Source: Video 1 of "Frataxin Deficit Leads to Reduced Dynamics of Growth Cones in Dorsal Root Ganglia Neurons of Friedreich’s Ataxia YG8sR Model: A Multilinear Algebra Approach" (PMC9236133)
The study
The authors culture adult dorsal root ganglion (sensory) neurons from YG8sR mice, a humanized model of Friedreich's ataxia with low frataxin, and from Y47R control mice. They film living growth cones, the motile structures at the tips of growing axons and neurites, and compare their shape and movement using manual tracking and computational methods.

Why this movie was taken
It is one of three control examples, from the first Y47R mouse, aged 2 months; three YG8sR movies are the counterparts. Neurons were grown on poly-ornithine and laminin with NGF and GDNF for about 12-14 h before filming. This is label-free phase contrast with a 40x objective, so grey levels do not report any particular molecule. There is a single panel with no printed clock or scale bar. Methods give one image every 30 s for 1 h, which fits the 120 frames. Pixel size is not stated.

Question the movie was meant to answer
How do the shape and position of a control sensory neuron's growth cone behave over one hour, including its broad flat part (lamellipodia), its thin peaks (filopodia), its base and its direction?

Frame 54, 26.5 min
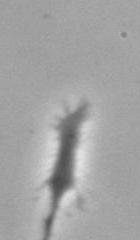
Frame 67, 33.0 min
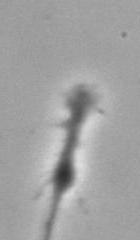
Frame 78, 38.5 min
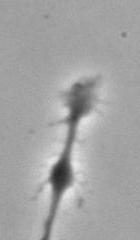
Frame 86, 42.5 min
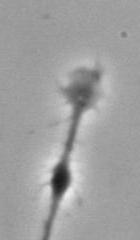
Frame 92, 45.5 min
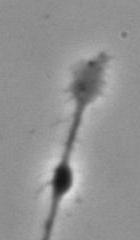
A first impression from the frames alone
A control cone moves on and leaves its dense rear behind as a stable bulb, although its front never makes a long stop. Seen: between about 27 and 33 min the filled column slims ahead of the old neck and dense material collects in a rounded bulb. By about 45 min the bulb is darker with a stronger halo, and it stays there to the end while the head moves on. Established knowledge: in cortical neurons, cones that pause can leave active remnants on the axon, some of which later branch. Mitochondria-filled swellings are also described in frataxin-deficient sensory neurons. Inference: this control neuron may be making a cone remnant or future branch site, not a degenerative spheroid. The sampled frames show no long pause of the leading edge that would explain it. The halo suggests the bulb gains height, so its darkening need not mean that cargo accumulates. It matters because a swelling count alone would misclassify this control.

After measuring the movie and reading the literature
A growth cone leaves a bulb behind
As the tip of a control mouse sensory nerve fibre crept forward, the back of its growth cone stayed put and rounded into a compact bulb that lasted to the end of the film, and two of the three disease-model films show the same.

What cannot be tested comes first: without labels, mass measurement or longer filming, the bulb's contents, cause and fate are unknown.

A growth cone normally becomes neurite by consolidation, when its rear narrows. In this control sensory neuron that narrowing was incomplete. The cone stretched forward, its middle thinned, and its rear stayed at the old neck and rounded into a bulb.

The observation holds. The background is fixed. The tip advanced at about 2.5 px/min with no stall above 3-4.5 min, while the bulb core stayed within about 5 px from frame 31 to 111. At the end the bulb was 19 px wide, two to four times the link and shaft.

The darkening needs care. Refocusing at frames 74-75 and 100-101 sharpens an unrelated stretch of shaft and darkens the bulb together. At matched focus the footprint halves while summed darkness falls from 454 to 317 and returns to 473. The similar start and end values favour compaction; the late rise counts against pure rounding and leaves accumulation open.

'The cone never paused' holds only for the front. The rear did pause, and a fixed rear under a moving front is the simplest source of the remnant (inference). Lateral spikes faded and no branch emerged, so a future branch site has no support within this hour. No fragmentation is seen.

Fixed bulbs occur in 1 of 3 control and 2 of 3 YG8sR movies, with a branched node in the third YG8sR. Both matching YG8sR tips stalled longer, 7 and 6 min, so formation without a front pause rests on one cell. One selected movie per mouse gives no frequency or genotype difference. Figures show bulbs behind other control cones, one shrinking within minutes.

The paper prints what appears to be this cell with its bulb in Fig 2A. The text read describes consolidation, and mentions swelling only as degeneration after axotomy. It says the base moves as soon as the cone advances; here it did not. Non-disease varicosities are known from hippocampal and cortical neurons, and spheroids from old frataxin-low sensory neurons; neither passage traces a cone's rear. A title linking paused cones to branch sites was seen only as a citation.

Verdict: a real and fairly ordinary variant of cone consolidation, already visible in the source figure. At most it cautions against reading one swelling in a still image as disease.

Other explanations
1. Local organelle accumulation (about 20%). For: the post-minimum OD rise; in hippocampal neurons most induced varicosities formed at pre-existing mitochondrial clusters (PMC9406316). Against: no visible pile-up or moving packets in the kymograph, a weak test at 30 s with no positive control.
2. Branch-competent remnant (about 5% as fate). Against: spikes fade, no branch. Not excluded after 1 h.
3. Degenerative spheroid (about 5%). Against: no fragmentation, the head re-enlarges, fibre continuous. Later fate unseen.
4. Focus artefact: explains the two sudden steps, not the outline, fixed position or thinning.

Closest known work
Nearest opened: PMC9236133 (source, large parts): depicts the bulb and names consolidation; does not discuss the remnant.
PMC9406316 (opened at passages): varicosities form without disease in hippocampal/cortical neurons through uneven mechanical support, and swellings tend to hold more organelles. Same: non-disease swelling. Differs: arises on existing axons, not from a cone's rear.
PMC5583981 (opened at passages): mitochondria-rich spheroids in YG8R sensory neurons from 24-month mice at 5 DIV. Differs in age, culture time, genotype; cone origin not shown in passages read.
PMC5645936 (opened at passages): only cites Szebenyi 1998, titled as interstitial branches developing from regions demarcated by the growth cone during pausing; that paper was not read.
Left as new: only the traced sequence from cone rear to bulb with a continuously advancing front, in 1 cell.

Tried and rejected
Raw darkness as accumulation: rejected because of focus steps at frames 74-75 and 100-101. Stage drift: rejected. Genotype difference (1 of 3 controls; 2 of 3 YG8sR, plus one partial): not testable with selected movies. Front-pause-free formation as a general rule: narrowed, since movies 5 and 6 stalled 6-7 min. Sudden tip drop near frame 98 in a check: threshold breakage, absent in a check. Transport tracks in the link: none clear, no positive control. Movie 5-6 darkness was not focus-corrected and is not used.

